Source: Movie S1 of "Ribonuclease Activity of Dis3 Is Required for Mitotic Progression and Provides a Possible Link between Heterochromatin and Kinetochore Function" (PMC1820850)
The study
The authors study Dis3, a ribonuclease subunit of the RNA-processing exosome complex, in the fission yeast Schizosaccharomyces pombe. They use the cold-sensitive mutant dis3-54, which can grow at 33°C (permissive) but not at 20°C (restrictive), to ask what Dis3 does during cell division.

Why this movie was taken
To follow microtubules over time in single living mutant cells rather than in fixed ones. This is a dis3-54 cell ("cell 1") at 20°C, expressing chromosomally integrated GFP-tagged alpha2-tubulin (Atb2) from the inducible nmt1 promoter; bright signal reports microtubules, including those of a mitotic spindle. Single greyscale panel; the cell outline is also visible, but how it was imaged is not stated. Confocal microscope with temperature control; images every 30 s for approximately 90 min according to the paper (the file has 204 frames, so the exact duration is unsure). No clock or scale bar is visible in the frames seen. Other movies show a second cell at 20°C and a cell at 33°C.

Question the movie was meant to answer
How do the microtubules of a dis3-54 cell, including any spindle and its length, behave over time at 20°C?

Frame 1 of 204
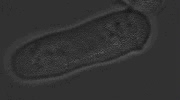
This rod-shaped fission yeast cell carries the cold-sensitive dis3-54 allele, which compromises a ribonuclease subunit of the RNA-processing exosome, and it is held at 20°C, where the mutant cannot grow. GFP-Atb2 joins the cell's own tubulin, so it marks polymer above a haze of unassembled subunits. In wild-type S. pombe, interphase microtubules form a few dynamic bundles along the long axis that centre the nucleus and guide growth to the tips. At mitosis these disassemble and tubulin is rebuilt inside the intact nucleus as a single bar between the two spindle pole bodies; it holds a short length until the chromosomes are attached, then elongates in anaphase to carry them apart. The movie asks whether a cell short of Dis3 function can follow this sequence, a link that is probably indirect, through misprocessed RNAs.

At present the cell looks to be in interphase. Its only hint of polymer is a faint, broken streak running lengthwise near one side of the mid-region, probably a cytoplasmic bundle, while most GFP-tubulin appears diffuse. No compact bright bar marks a spindle and no septum crosses the cell, although such weak signal in one view could miss a short or out-of-focus spindle.

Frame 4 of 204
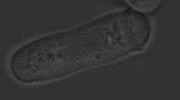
The cell still shows no spindle, and the one candidate microtubule bundle can no longer be followed: the faint lengthwise streak along one side of the mid-region is lost by the next image and does not return, leaving only diffuse GFP-tubulin. Over the minute or so covered here, a fission yeast interphase bundle could plausibly shrink back, since the plus ends of its microtubules repeatedly switch to rapid disassembly, and wholesale loss of such bundles also precedes mitosis. However, small dark bodies, probably vacuoles or lipid granules, sharpen or appear in both halves of the cell and near the middle at the same time, so the optical plane has probably shifted and the bundle may simply lie outside it.

The loss is therefore not evidence of mitotic entry or of a tubulin defect in dis3-54. The smoother zone between the two granular regions probably holds the nucleus, where a spindle would form.

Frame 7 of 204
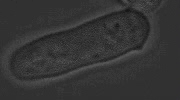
The cell still has no spindle and no microtubule bundle that can be followed; GFP-tubulin looks diffuse throughout, including the smooth mid-region where the nucleus probably lies. The faint pale patches among the granules change shape from one image to the next and never hold a line, so they do not qualify as polymer.

The small dark bodies do change: the cluster in one half fades, while in the other a single body becomes distinct. Such granules jostle in the crowded cytoplasm over tens of seconds, but the cell's dark rim also thickens all round, so focus is probably still drifting and their real movement cannot be separated from it. Because the plane has changed without revealing a bright bar, a robust spindle hidden just out of focus is somewhat less likely. Interphase remains the best reading, though low nmt1-driven expression could leave thin bundles undetectable. Nothing here yet shows an effect of reduced Dis3 function.

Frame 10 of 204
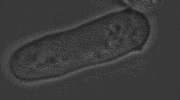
The cell shows no spindle or traceable microtubule bundle over this interval and still fits interphase, without proving it. Pale patches come and go beside the dark granules, notably in the half next to the neighbouring cell, but they change shape between images and never form a lasting line. They are more likely the refractile edges of vacuoles or lipid granules than tubulin polymer.

Those granules keep rearranging: a single body gains a close partner, and several bodies sharpen in the opposite half and then blur or regroup. Thermal jostling and active stirring of the cytoplasm could both contribute, but the cell's rim also sharpens, so refocusing explains at least part of this. The cell's length and outline hold steady.

Earlier notes read the grey interior as diffuse GFP-tubulin; because it is no brighter than the medium outside, it may be mostly transmitted-light contrast, so the unassembled tubulin pool cannot be judged here.

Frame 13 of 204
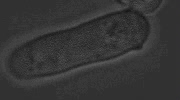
The cell still has no spindle, no traceable microtubule bundle and no septum, so interphase remains the best reading but is unproven. Cell and medium dim together, so the darker interior is not evidence that GFP-tubulin is being lost.

What changes is the granules. In the half beside the neighbouring cell, two dark bodies first stay distinct, then lie so close that they read as one oblong patch. In the other half, a compact body blurs while fainter ones appear nearer the tip. These are probably vacuoles or lipid granules jostling in the cytoplasm; overlap or slight defocus explains the apparent merger as well as fusion would.

The steady angular shoulder near the neighbour's end may be a birth scar, the wall ridge left by the previous division. If so, the short rounded cap beyond it is the new end and has grown little since then. No growth is detectable here, as expected over such a short interval.

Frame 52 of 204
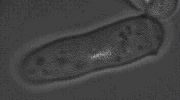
The cell has entered mitosis and built a spindle: GFP-Atb2 first gathers into one faint dot in the smooth mid-region about 2–3 min after the previous note (frames 16–20). The dot stretches into a bar about a tenth of the cell long within a few images and about a seventh by frame 28. In wild type such a dot is tubulin polymerising at spindle pole bodies that have only just begun to part, and the same step is probably seen here. It precedes the sideways jump of the whole cell at frame 28, so the jump did not reveal a ready-made spindle. This dis3-54 cell can assemble one at 20°C.

The bar lies nearly parallel to the long axis but off it, nearer one flank, with no cytoplasmic bundles visible around it. It then slows, creeping to nearly a fifth of the cell by about frame 40 and gaining little more by frame 52. Its swings in brightness accompany those of the whole view. In wild type, a short, steady spindle accompanies chromosome attachment, as opposing motor forces balance and the spindle checkpoint restrains anaphase. The same balance probably acts here, but a pause this short, in the cold, does not yet show an arrest.

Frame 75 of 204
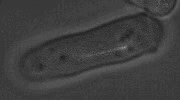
The spindle has left its short, nearly steady length and is elongating: the GFP-Atb2 bar now spans just over a third of the cell instead of about a fifth, while the cell keeps its length. Most of the net gain lies toward the neighbouring cell: that end has advanced steadily, whereas the opposite end shifts back and forth and finishes close to where it stood during the short-spindle phase. Bright signal alternates between the two ends, probably because a tilted spindle crosses the focal plane, so small length changes and gaps in the bar are not reliable. One-sided lengthening could mean that the whole spindle slides toward the neighbour as it grows, since motor sliding pushes both poles apart.

Anaphase B is a likely explanation. In wild type, kinesins such as Klp9 and Cut7 slide antiparallel microtubules apart as polymer is added at the midzone, and the thin middle seen here fits a stretched bundle. But chromosomes are unlabelled. Weak kinetochore attachment could instead let motors lengthen the spindle without separating sisters, a defect known in other dis mutants. So far, impaired Dis3 function has not stopped elongation.

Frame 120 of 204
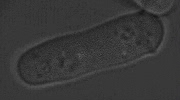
The spindle has stopped elongating short of a full anaphase: throughout this interval, while it can be followed, GFP-Atb2 spans only about a third of the cell. Until shortly before the present image, two brighter ends were joined by a faint, thin middle, so it was probably still one stretched bipolar bundle. Meanwhile the bar has moved sideways, from nearer one flank toward the cell's long axis. Wild-type anaphase B continues until the poles lie near opposite cell ends, and the final spindle length it reaches is about the same from 15 to 40°C, though more slowly in the cold (PMC10823497). No net gain over roughly 17–22 minutes therefore suggests a stall, though tilt could hide some length. This weakens my earlier anaphase B reading. Spindle stretch without full chromosome separation, perhaps from poor kinetochore attachment and checkpoint restraint, now looks at least as likely, but neither chromosomes nor checkpoint proteins are visible.

The bar is now barely traceable, with only a faint spot near its former end away from the neighbour; the pale spot in the other half lies off its line, beside a granule. Disassembly is possible, but bleaching or defocus could look the same. There is no septum or clear cytoplasmic microtubule array to indicate mitotic exit.

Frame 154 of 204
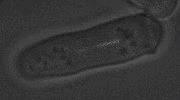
The spindle is still standing and still stalled. GFP-Atb2 forms a thin, straight bar through the smooth mid-region, spanning about a third of the cell as it did before it faded. The bar was already whole again by frame 123, about a minute and a half after the fading, and recurs through the rest of the interval. Its return so soon, along the same line and at the same length, makes defocus the likeliest reason for the fading; it leaves little time for disassembly and rebuilding, and weakens my earlier suggestion of disassembly.

The bar has completed its move onto the cell's long axis and lies more nearly parallel to it, so the spindle has probably both shifted and pivoted, as it might if the nucleus were being recentred. Its fainter half, away from the neighbour, may dip out of focus.

The spindle has made no clear net gain for about 35–40 minutes, much longer than wild-type anaphase B usually takes, even allowing for the cold. Motors and crosslinkers probably hold it at a force balance. Checkpoint-restrained, still-joined chromatids would explain that, but without a chromosome marker this remains a guess. No septum or clear cytoplasmic array indicates mitotic exit.

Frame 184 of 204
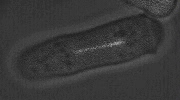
The spindle persists as one continuous bipolar bundle and has still not completed anaphase. GFP-Atb2 joins both ends in a single bar, including the half that was too faint to follow earlier, so antiparallel microtubules are probably still crosslinked at the middle. The bar spans slightly over a third of the cell; its small apparent gain could be slow sliding, but better-resolved ends explain it as well.

The brighter signal does not show new polymerisation: the bar faded, blurred and returned in place within minutes, while the neighbouring cell brightened too, so focus and detection changed. This strengthens the case that the earlier fading was not disassembly.

About 48–55 minutes have passed since the spindle reached this length. Wild-type cells would normally elongate further, then dismantle the spindle and build a medial microtubule array, yet neither that array nor a septum is visible. Delayed anaphase with persistent checkpoint signalling fits, but chromosome separation remains unseen, and cold or imaging stress could contribute.

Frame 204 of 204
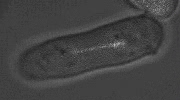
The spindle remains bipolar and stalled to the end of the movie, with no net elongation over these last 9–10 minutes: GFP-Atb2 still spans slightly over a third of the cell. Just before the end, it blurs into two weak patches without a visible middle, then reappears as a continuous bar at the next image. Such a rapid return in place, alongside sharpening and softening of the granules and cell rim, fits defocus rather than collapse and rebuilding. It also supports that reading of the earlier fading.

This dis3-54 cell therefore built a spindle and lengthened it partway, then held it near that length for about 57–64 minutes, a minimum because no breakdown was seen. The microtubules are probably held by crosslinkers and balanced motor forces, with the checkpoint perhaps delaying anaphase. Without a septum or post-anaphase array, mitotic exit remains unsupported. Chromosome and checkpoint markers, plus comparison with 33°C, are needed to test that cause and Dis3's contribution.

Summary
Fission yeast segregate chromosomes inside an intact nucleus, where tubulin forms a bipolar bar that motors hold short until chromosomes attach, then elongate. This dis3-54 cell at 20°C initially showed no clear spindle and was probably in interphase. GFP-Atb2 gathered into a dot in the mid-region at about frames 16–20 (7–10 min) and stretched into a bar about a seventh of the cell long by frame 28. Assembly was therefore recorded, and it began before the cell's position jumped at frame 28.

The short spindle crept to about a fifth of cell length by frames 40–57 (17–28 min). By about frame 75 (33–37 min) it spanned just over a third, most of the net gain lying toward the neighbouring cell. It then lengthened little, reaching slightly over a third by frame 204 (90–102 min), and so persisted for at least 57–64 min after stretching. Slow creep remains possible, so "strongly slowed" is safer than my earlier "stalled". Temporary fading was probably mostly defocus, because the bar returned within a few images. No septum or post-anaphase array appeared, and cell length stayed nearly constant.

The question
The movie answers the descriptive question well, but the cause only partly. At 20°C this dis3-54 cell assembles a bipolar spindle, holds it short for roughly 15–20 min, elongates it partly by frame 75, and keeps it at little greater length to frame 204. Assembly itself therefore does not strictly fail; progression beyond partial elongation is severely delayed. The end was not recorded, and tilt and focus limit length measurements.

The companion movies point the same way. The second cell at 20°C also holds a spindle of about a third of its length for most of its movie, before its two bright ends draw further apart. The cell at 33°C goes from a dot to a spindle at least half its length, then to a medial array and a septum, within about 60 images. In wild type at 25°C the spindle lasts about 30 min in all (PMC6391065), and final spindle length hardly depends on temperature, although occasional spindles stay short in the cold (PMC10823497). Cold alone is thus an unlikely full explanation, but no wild-type cell at 20°C is shown. Without chromosome or checkpoint markers, these cells cannot show whether sisters failed to separate, whether the checkpoint acted, or how Dis3 loss leads there.

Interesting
First, the spindle shifts sideways, from nearer one flank at frame 52 to the long axis by about frame 150, mostly between frames 90 and 150 while its length is nearly constant. This could reflect nuclear centring or pushing by astral microtubules. The shift is fairly certain, its cause is not. Three-dimensional imaging with nuclear-envelope and spindle-pole markers, with and without astral microtubules, would test it.

Second, the end toward the neighbour is brighter at frames 154 and 204. Its half-spindle could contain more microtubules, but tilt explains this equally well. Confidence is low, since brightness alternated earlier. Z-stacks with labelled poles and kinetochores would distinguish these possibilities.

Third, no septum is visible more than 80 min after the spindle was first seen, whereas one is visible in the 33°C cell. In wild type, septum deposition begins in early anaphase B, when the spindle is about 56% of cell length (PMC5993333), a length this spindle never reached. Cytokinesis may be restrained along with spindle progression, rather than cutting through an undivided nucleus. Confidence is moderate for septum absence, low for mechanism. Labelled contractile ring, cyclin B and septation-signalling proteins, plus checkpoint deletion (mad2Δ), in wild-type and mutant cells would test it.

